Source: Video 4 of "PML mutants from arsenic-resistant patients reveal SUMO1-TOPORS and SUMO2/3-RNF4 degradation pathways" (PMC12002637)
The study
The authors put YFP-tagged PML (isoform PML-V), either wild type or carrying one of two missense mutations found in leukemia patients (A216T or L217F), into human U2OS cells that lack their own PML, and study how each form responds to arsenic, a drug used against acute promyelocytic leukemia.

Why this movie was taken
It is one of six live-cell movies, one untreated and one arsenic-treated for each PML form. This one shows the A216T form in 1 μM arsenic. Green is YFP-PML fluorescence; the green spots are PML bodies, which are nuclear structures. No other marker is shown, so cell and nuclear outlines are not marked. Single panel; maximum intensity projections of deconvolved stacks (5 planes, 2 μm apart), 40× objective. Images every 15 min over 15 h by the caption; the file has 70 frames, about 53 distinct, so the exact time of each frame is unsure. No clock is printed. Scale bar 5 μm.

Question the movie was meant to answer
During arsenic exposure, do the number, size or brightness of the A216T YFP-PML bodies change, and if so how?

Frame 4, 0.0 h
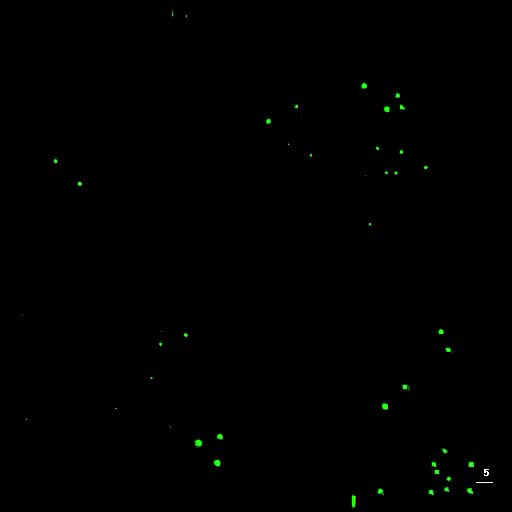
PML is a TRIM-family protein that self-assembles through its RING, B-box and coiled-coil regions into nuclear bodies. SUMO attached to PML and PML's SUMO-interacting motif then help these bodies recruit partners such as SP100 and DAXX. In wild-type PML, other work shows that arsenic engages a cysteine-rich site in B-box 2, increases SUMO modification, and leads SUMO-targeted ubiquitin ligases such as RNF4 to mark PML for proteasomal degradation. Bodies often enlarge or coalesce before they are lost. A216T lies beside the key cysteines (C212/C213), so the movie asks whether this mutant still responds. Because the cells lack endogenous PML, bodies must be built on the tagged mutant.

At the start, A216T PML clearly can assemble bodies: compact foci sit in groups of roughly two to nine, many spanning about 10 to 15 μm, so each group probably marks one nucleus. The bodies differ within and between groups, from barely detectable specks to foci approaching 2 μm, including three large ones in one group, which probably reflects differing expression and body maturity. Little nucleoplasmic PML is visible, although the display contrast could hide a dim soluble pool. This frame gives the baseline and cannot yet show an arsenic effect.

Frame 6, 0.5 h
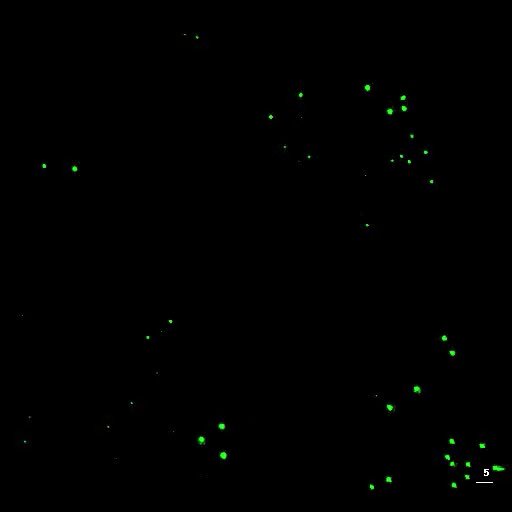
The A216T bodies persist as separate structures through this first half hour, with no clear sign yet of arsenic-driven merging or loss. The three large bodies keep their triangular arrangement, and all eight bodies of the crowded nucleus can be matched as their pattern shifts and turns: seven stay compact, and the eighth becomes the elongated body at the field edge, probably distorted there rather than reshaped by arsenic. This coordinated motion points to the cells moving and their nuclei rotating, carrying the bodies along, rather than to bodies travelling through the chromatin.

A dim sixth focus joins one five-body group, but at the detection limit it could be a small body moving into focus as easily as new assembly. In other work, arsenic raises the modification of wild-type PML within an hour [PMC3889398], so stable bodies do not rule out early modification here, which YFP cannot report.

Correction: a few of the faintest specks noted at baseline stay fixed while nuclei move, so they are probably background, not PML bodies.

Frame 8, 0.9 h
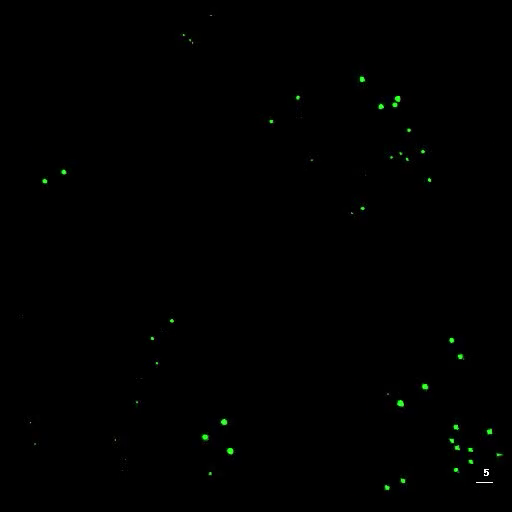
Nearly an hour into arsenic, the A216T bodies remain assembled, with no consistent loss, enlargement or merging. The large triad keeps its three bodies, the six-body nucleus keeps all six, and the crowded nucleus keeps all eight as it shifts, so body scaffolds persist while the nuclei move. The wedge-shaped body at the edge is still distorted and says nothing about shrinkage.

The clearest rearrangement is in the four-body group, where two bodies close from about 3 to 2 μm apart yet stay distinct. They could be heading for fusion, but nuclear rotation could also bring them closer in projection, as it may for the isolated pair, whose spacing falls from about 9 to 6 μm.

Small bodies change in both directions: one appears near the triad, while others fade or vanish in the central group. With planes 2 μm apart, small bodies moving between planes probably explain this better than simultaneous assembly and degradation.

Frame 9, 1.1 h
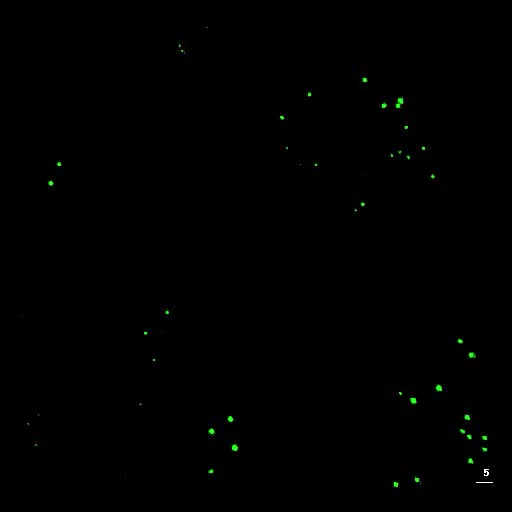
The A216T bodies still show no consistent loss or merging just over an hour into arsenic, and most of the change is nuclear movement. The isolated pair swings by about 40° while staying roughly 6 μm apart, as expected if its nucleus rotates with the bodies held in place. In the four-body group, the close pair remains two bodies, now nearly touching at about 1.6 μm, so fusion is possible but unproven.

Six bodies of the crowded nucleus shift together toward the nearby field edge. The seventh and the clipped wedge are no longer visible, and that shared motion would carry them out of view, so this is probably not degradation.

Small bodies gain signal in several nuclei. The one that appeared beside the large triad at 0.9 h nearly doubles in apparent area, one brightens beside the two large bodies of a neighbouring nucleus, and others reappear in the central group. Movement into focus could explain all of these, though PML recruitment to a growing body is a real possibility beside the triad.

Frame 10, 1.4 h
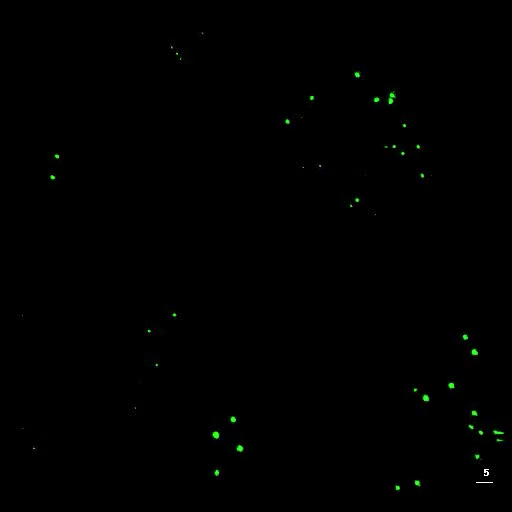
About 1.4 h into arsenic, the A216T bodies still behave as stable scaffolds, and one nucleus is gaining PML rather than losing it. The body that appeared beside the large triad at 0.9 h has more than doubled in apparent area and approaches its neighbours, which do not shrink in step. New assembly or growth by PML recruitment would do this, although gradual entry into an imaged plane could look similar.

Elsewhere the larger bodies can nearly all be matched, without consistent change. The close pair in the four-body group remains two bodies about 1.7 μm apart as the group shifts, so contact without fusion is still possible. The isolated pair turns about 10° further at constant spacing, again suggesting nuclear rotation.

The three-body nucleus moves nearly 4 μm toward the crowded nucleus. Its small body travels with the large two, so it is a genuine PML body. All six bodies of the crowded nucleus remain. Two taper into parallel streaks at the field edge, as the earlier wedge did, so this is edge distortion rather than arsenic reshaping them.

Only weak foci change otherwise: one in the central group disappears and another dims, while the uppermost cluster now resolves three specks. Focus shifts probably explain these, though loss of small bodies cannot be excluded.

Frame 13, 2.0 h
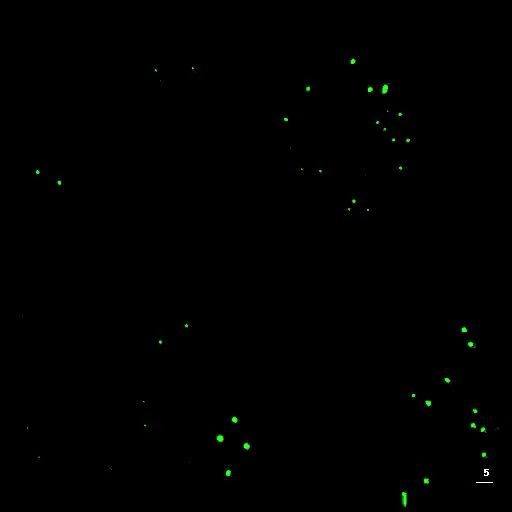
By 2.0 h, most A216T bodies persist, but one pair may now be joining. In the four-body group, the two close bodies were still separable about 15 min earlier and now form a single elongated body about 3 μm long. It lies along their former axis and has not rounded up. They may be starting to coalesce, which PML bodies can do without arsenic, but projection overlap could also hide a gap. A lasting merged body that rounds up would support fusion.

Elsewhere nuclear rotation dominates. The isolated pair swings by roughly 75° at 6–7 μm spacing, and the six-body nucleus turns about 20° with every body retained. The triad and its neighbouring body, now close to full size, also turn together without obvious shrinkage.

The edge nucleus loses its two outermost bodies, probably out of view. A small body in the left-hand group dims and then disappears; defocus or real loss could explain it.

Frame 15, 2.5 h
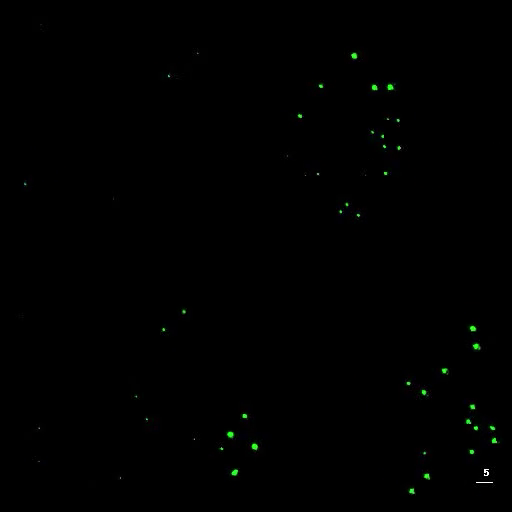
A216T bodies remain largely stable at 2.5 h, but one pair has probably fused. In the four-body group, the elongated body shortens by the next time point and is now compact, about 2 μm across. Its rounding suggests that mutant PML can still rearrange within a body, although one body could lie behind the other. A single event does not establish an arsenic response.

The crowded nucleus again shows six bodies: the two missing outermost ones have returned, supporting loss from view rather than degradation. In the nucleus at another field edge, the streak becomes a compact body once clear of the edge, and a small third body appears.

The isolated pair drops to one body, which then dims. Fusion should not leave a weaker body, so movement out of the imaged planes, or genuine loss, is more likely. One body of another pair fades and recovers, as focus drift would produce. The triad persists, with a small new focus beside it that could be newly assembled or newly in focus.

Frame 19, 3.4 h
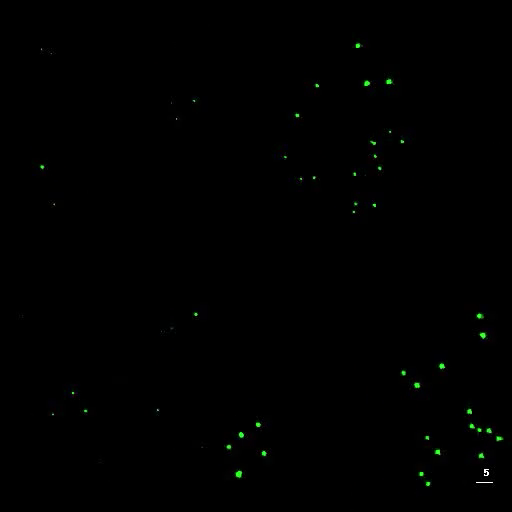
At 3.4 h, A216T PML still sustains bodies in most nuclei, with no general collapse. The crowded nucleus retains six bodies, and the probable fusion product has not re-separated, which strengthens the case for coalescence. A second candidate appears in the right-central group: two small bodies move from roughly 3 to 2 μm apart, then show as one elongated body. Contact is possible, but the nucleus is also turning and could overlap them in projection.

The small focus beside the triad brightens progressively, so it is a genuine body. Two of the triad's large bodies look smaller meanwhile. PML redistribution between bodies could do this, but so could nuclear tilt relative to the widely spaced planes.

A dim three-body cluster emerges at lower left, probably a nucleus entering focus, while one body of a separate pair nearly vanishes. The lower-edge nucleus moves inward and shows a fourth body. These opposing changes do not yet indicate a common arsenic response.

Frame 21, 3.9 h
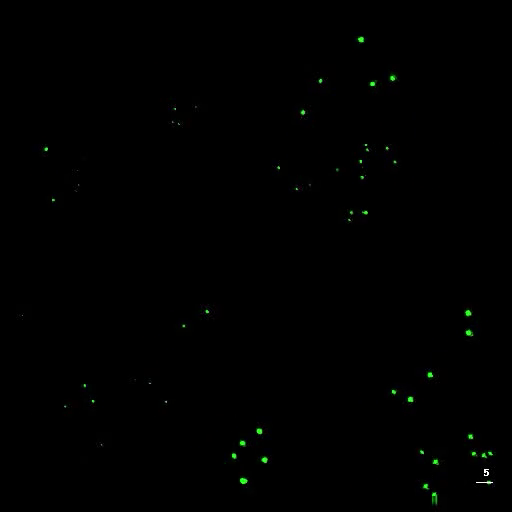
At 3.9 h, A216T bodies still persist without general loss or growth, and the second fusion candidate now looks doubtful. In the right-central group, the elongated body resolves into two foci about 1.5 μm apart and they stay separate through the interval. Since the surrounding bodies turn together by roughly 25°, nuclear rotation probably overlapped them in projection, though brief contact without fusion is possible.

Dimming is also reversible: the nearly vanished partner in the left-hand pair brightens, as does the weak partner in the central pair. Return toward an imaged plane explains this more simply than degradation and rebuilding. Other small bodies dim meanwhile, so gains and losses remain mixed.

The five bright bodies of the lower-central nucleus all persist, as do the three large triad bodies, without clear further shrinkage. The crowded nucleus drops from six visible bodies to five, but the missing one lay beside the field edge and probably moved out of view.

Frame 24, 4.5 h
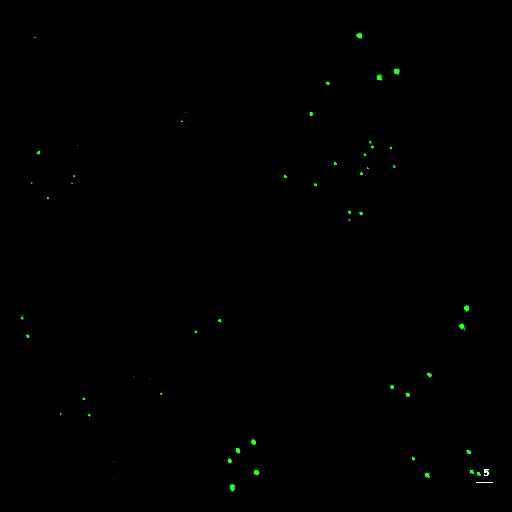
At 4.5 h, A216T PML still maintains its bodies in most nuclei, and the visible losses come mainly from cells moving. The crowded nucleus and its neighbour travel steadily toward the lower field edge. The neighbour goes from four visible bodies to two. The crowded nucleus goes from five to three, with one body probably hidden by the scale label and another probably at the field edge, so its bodies need not be lost. Conversely, a nucleus enters at the left edge, first as a streak and a focus, then as two compact bodies, so this is arrival rather than assembly.

The doubtful fusion pair in the right-central group stays two foci about 1.6 μm apart, further weakening the case for coalescence. The small cluster below it briefly shows four foci at about 4.3 h and then three, as overlap or a focus change would produce. All five lower-central bodies persist.

Size changes oppose each other: two large bodies of the uppermost nucleus look bigger, while those of the three-body nucleus above the crowded one look slightly smaller. A shared arsenic response is not evident. The upper-left cluster fades from four specks to two; defocus is likely, but loss of weak bodies remains possible.

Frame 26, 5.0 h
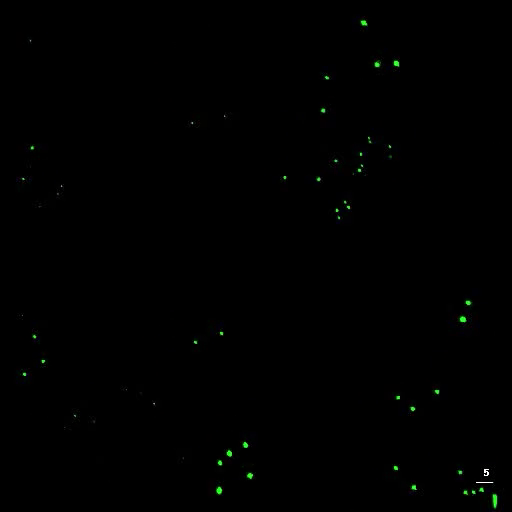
A216T bodies remain stable in their brighter nuclei at 5 h, without the widespread loss expected if arsenic were clearing mutant PML. All five lower-central bodies and the three large bodies of the uppermost nucleus persist, while the crowded nucleus again shows five, including one stretched at the field corner. Their return even as the nucleus moves farther down shows that its drop at 4.5 h was concealment, not degradation. The left-edge nucleus gains a third body, first seen as an edge streak, so it arrived rather than assembled.

In the small cluster below the right-central group, one focus elongates and then becomes two, about 1.8 μm apart. This resembles fission, but four separate foci already showed there at about 4.3 h, so nuclear rotation separating two overlapping bodies is the better explanation.

The lower-left cluster and its neighbour dim across several bodies together. A shared drift out of focus explains this best, though degradation of weak bodies remains possible.

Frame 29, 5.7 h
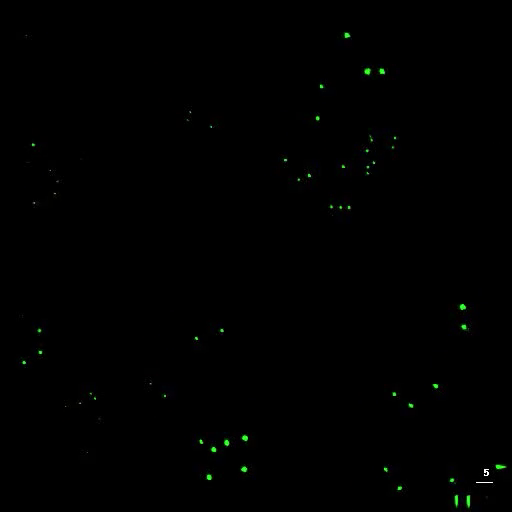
A216T PML still holds its bodies together at 5.7 h, and several weak bodies recover rather than being cleared. The lower-left cluster goes from three dim foci to about five, two of them brighter, and one body in its neighbour also brightens. This supports the earlier defocus explanation over degradation. A partner body in the upper-left pair fades, however, so changes in weak bodies remain mixed.

In the lower-central nucleus, all five bodies persist and a sixth appears dimly at its margin, then brightens by the next time point. New assembly is possible, but entry into an imaged plane is equally plausible. The earlier five do not shrink as it appears, so it is not simply half of one of them.

In the small four-body cluster, two bodies show as one brighter focus, then separate again to about 2.5 μm as the group turns, again as expected from overlap during nuclear rotation.

The crowded nucleus straddles the lower edge, where several of its bodies show only as streaks, so its visible count says nothing about loss. The triad keeps all three bodies, so arsenic has produced no clear shared response.

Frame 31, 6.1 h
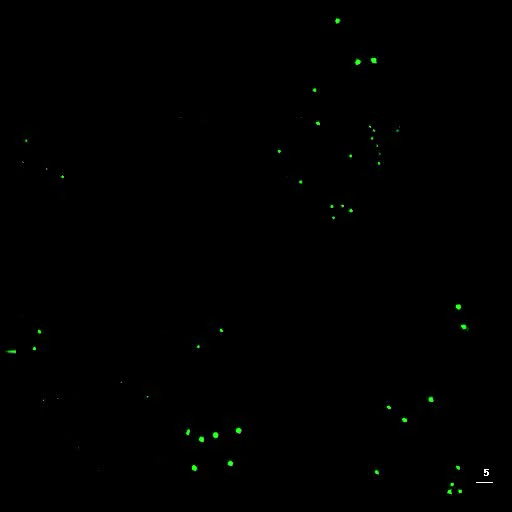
A216T PML still sustains its brighter bodies at about 6 h, while the losses fall on the weakest ones. The lower-central nucleus keeps all six bodies as it moves. Its newest member persists and looks larger and elongated, so it is a real body, through either PML recruitment or fuller entry into an imaged plane. The triad and the three-body nucleus above the crowded one also persist, and the central pair turns about 15° at roughly 8 μm spacing. The crowded nucleus shows four compact bodies again, its edge streaks having resolved.

The dim upper-central cluster almost vanishes and the lower-left cluster fades again from about five foci to two. Meanwhile the fourth body of the small cluster below the right-central group brightens steadily, which argues against uniform bleaching or field-wide clearance. Nuclei changing height could explain both trends, though arsenic-driven loss from low-expressing cells cannot be excluded.

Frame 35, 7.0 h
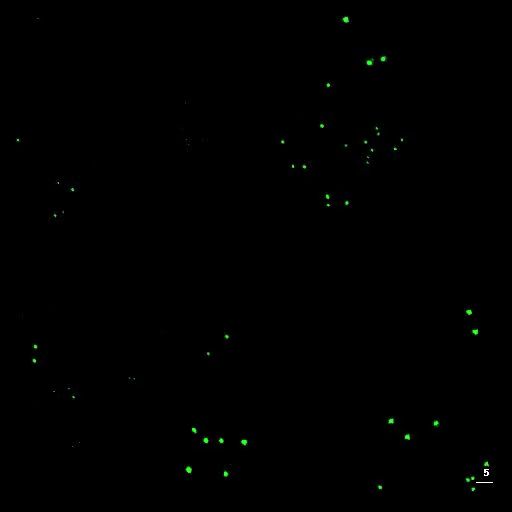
A216T PML still sustains its bodies at about 7 h, and even the weak ones show recovery rather than progressive clearance. The dim chain in the upper-right nucleus keeps about six small bodies while it bends and turns, and a neighbouring focus gains a partner that persists. In the left-hand group, one body disappears and returns at the next time point. Its speed suggests passage between imaged planes, not degradation followed by rebuilding.

In the right-central group, a body that had dimmed to a barely visible speck at 6.1 h is distinct again about 3–5 μm from its neighbour and stays visible. It was already clear at 5.9 h, so return to focus explains it better than new PML recruitment.

The small four-body cluster drops to three, with one body looking larger. Two were about 3 μm apart one time point earlier, so fusion is possible, but this nucleus has shown overlap during rotation before.

All six lower-central bodies and the large triad persist, with size changes in both directions and no shared arsenic response.

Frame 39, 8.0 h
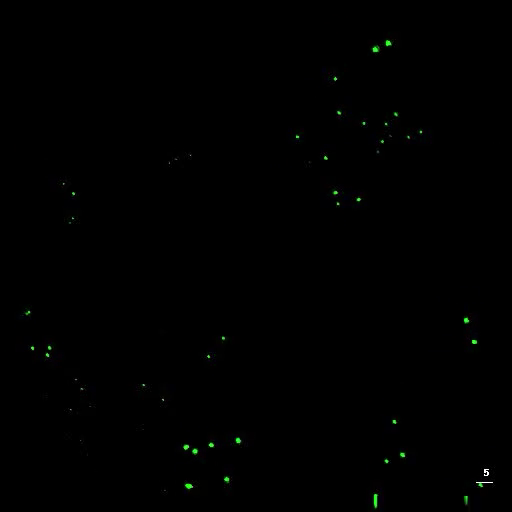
A216T PML still keeps its bodies assembled at 8 h, and the conspicuous disappearances come from nuclei leaving view. The uppermost triad drops to two as its outer body stretches into an edge streak and then vanishes, and bodies at the lower edge follow the same course. Conversely, the left-edge nucleus moves inward and its neighbour arrives as a streak that becomes compact, so these gains are not assembly.

The three-body nucleus above the crowded one turns by roughly 65–80° yet keeps all three bodies. Two look progressively smaller, which could be PML loss or tilt between planes; the six lower-central bodies show no matching decline.

In the upper-right chain, two small bodies about 1.8 μm apart draw together and end as one brighter body, a candidate fusion that overlap could mimic. The small cluster stays at three, which fits fusion but equally a fourth body outside the imaged planes. A left-hand body vanishes and returns, again suggesting defocus, although an isolated one nearby disappears without returning.

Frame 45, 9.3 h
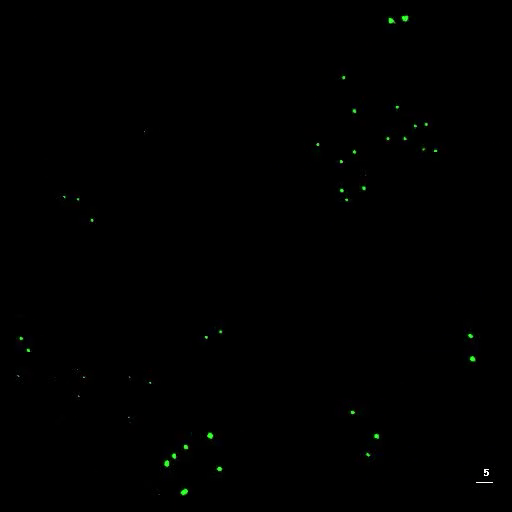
A216T PML still maintains its bodies past 9 h, and bodies in several nuclei turn as a set without being cleared. The lower-central nucleus rotates by about 25° yet keeps all six bodies, with its row of four still about 15 μm long, so bodies seem held in place within the nucleus. The three-body nucleus also turns as it travels about 10 μm, and its bodies shrink no further.

The bright right-hand pair, however, now looks about a third smaller than around 7 h in both bodies, while the lower-central bodies hold their size. Gradual PML loss from that nucleus or a change in its height relative to the widely spaced planes could explain this; a field-wide response or uniform bleaching would have affected both nuclei.

Weak bodies recover in places. A faint focus in the right-central group brightens within one time point and then stays about 5 μm from its neighbour. The upper-right chain opens into seven distinct bodies of more even brightness. Recruitment or return to focus could explain both.

The upper-central cluster falls to one speck, so loss from dim cells remains possible. The crowded nucleus's last edge streaks disappear as it leaves view.

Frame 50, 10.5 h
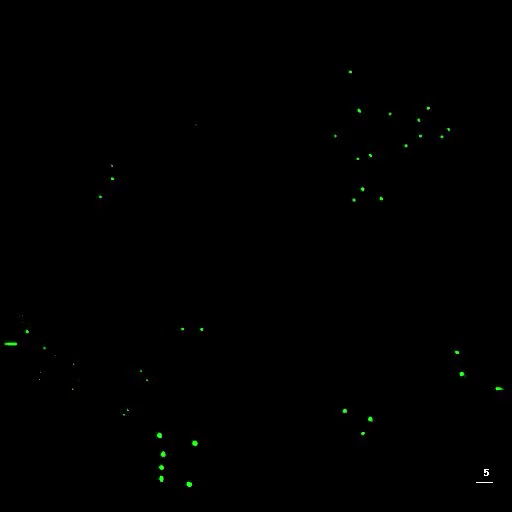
A216T PML still sustains its bodies at about 10.5 h, even through substantial nuclear rotation. The lower-central nucleus turns by roughly 50° and all six bodies turn with it: the row of four swings upright while the other two stay about 12 μm apart. The row shortens only from 15 to 13 μm, as slight nuclear tilt would produce. Its lowest body streaks at the field edge and then regains a compact shape.

The three-body nucleus keeps its bodies while their spacings contract, the longest from about 14 to 8.5 μm within the last step, probably through tilt or cell rounding rather than PML loss. The right-hand pair stays at its reduced size. The upper-right chain retains seven bodies. The small cluster opens up without showing a fourth body, which fits fusion but does not exclude a body out of focus.

In the dim upper-central cluster a second body returns and then fades, which favours focal movement over steady degradation. The uppermost pair disappears abruptly beside the edge, probably by leaving view, while streaks at the left and right edges mark arriving bodies. No shared arsenic response is evident.

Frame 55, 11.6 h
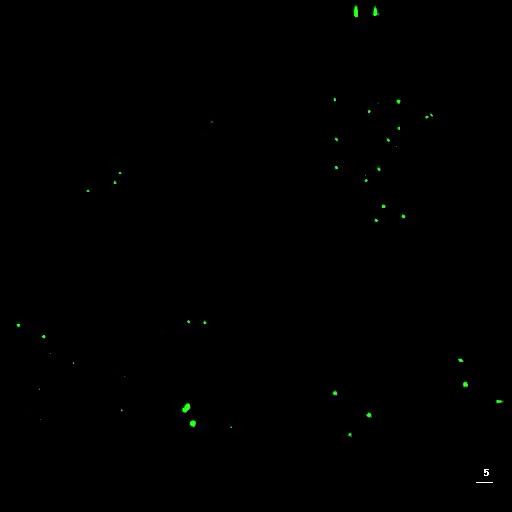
The lower-central nucleus has abruptly lost its fixed body arrangement, probably because its cell is entering mitosis. Its six A216T bodies first draw moderately closer (the upper two go from about 10 to 7.5 μm apart). Within one time point they then become a tight cluster of about three large bodies, two touching, displaced by roughly 13 μm. In other work, PML bodies lose their chromatin tethering at mitotic entry and aggregate into fewer, larger bodies, but two B-box 2 mutations from arsenic-resistant patients prevented this [PMC6721746]; if this is mitosis, A216T can still form such aggregates. Arsenic-driven coalescence or projection overlap remains possible, but neighbouring nuclei show no such collapse, and the large bodies argue against simple clearance.

In the upper-right chain, two bodies close from about 4.5 to 1.3 μm, join as an elongated body and then look compact, another candidate fusion. Two streaks at the top edge are probably the missing pair returning. Weak left-hand foci recover and fade again, consistent with focus changes.

The three-body nucleus re-expanded to about 13 μm one time point after its contraction, which points to transient tilt rather than mitotic rounding.

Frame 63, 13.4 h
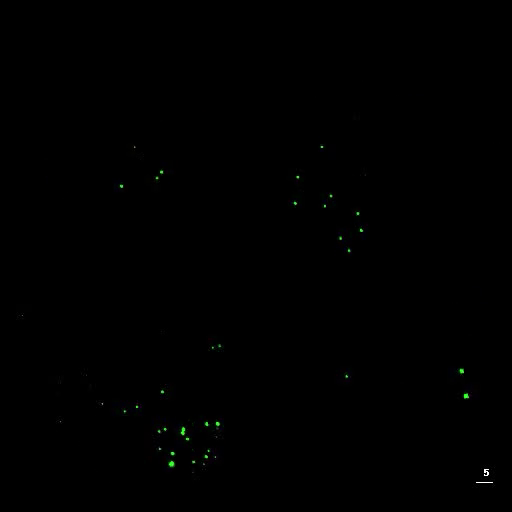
The lower-central cell has probably divided and is rebuilding its A216T bodies in early G1. Its large aggregates first slip from view, as a rounding cell would lift them out of the imaged planes, and only one to three bodies show until 12.5 h. About ten appear by 12.7 h, then roughly fifteen by 13.4 h, loosely in two neighbouring groups. An untreated wild-type nucleus in the same study goes through a similar collapse, after which large aggregates move apart and many small foci appear, so this needs no arsenic. In other work, mitotic PML aggregates can be inherited unevenly and PML is later re-imported into nuclei [PMC6721746]. The one outsized body among many small ones fits that, though some foci may be cytoplasmic and the two daughters are inferred. The mutant can thus form many bodies late in treatment.

In the small cluster, three since 7.0 h, a fourth body emerges from 11.8 h and is distinct by 12.5 h, which weakens its fusion case.

The upper-right chain contracts from about 18 to 12 μm, then vanishes within three time points, away from any edge. Rounding out of focus is likely, but degradation is possible. The three-body nucleus also fades to one body. Nearby right-central bodies and the bright right-hand pair persist, so no shared clearance is evident.

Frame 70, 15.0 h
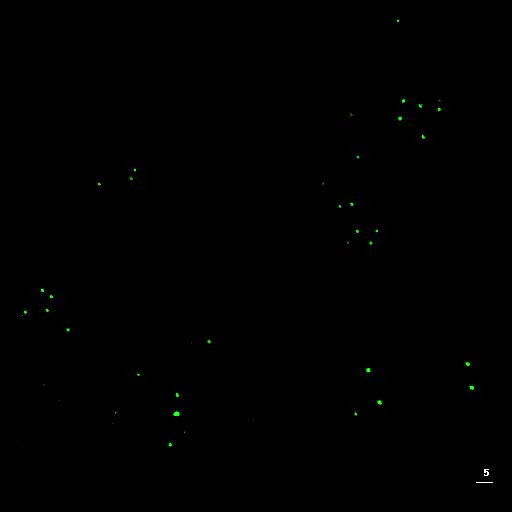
A216T PML still forms and keeps bodies through about 14.8 h, with no field-wide arsenic-driven clearance evident. The probable daughters of the lower-central cell retain roughly fifteen bodies in two groups. Their outsized body shrinks steadily between 13.4 and 14.1 h, losing about 60% of its apparent area, while the smaller ones persist, as if a mitotic aggregate were releasing PML for reuse, though defocus could contribute.

The vanished upper-right chain gives way by 14.1 h to two dim sets of three or four bodies, and about five faint bodies appear by 14.8 h where the three-body nucleus faded. Rounding and division could explain both; the returns weaken my earlier degradation alternative. One body of the right-hand pair regains most of its earlier apparent size, as a change of focus would allow.

The last frame repeats the one at 12.5 h and is out of sequence. All at once, fifteen bodies become three including one large body, the chain is compact at about 12 μm, the three-body nucleus is bright, and steadily drifting nuclei jump backward, so none of this is sudden fusion or loss.

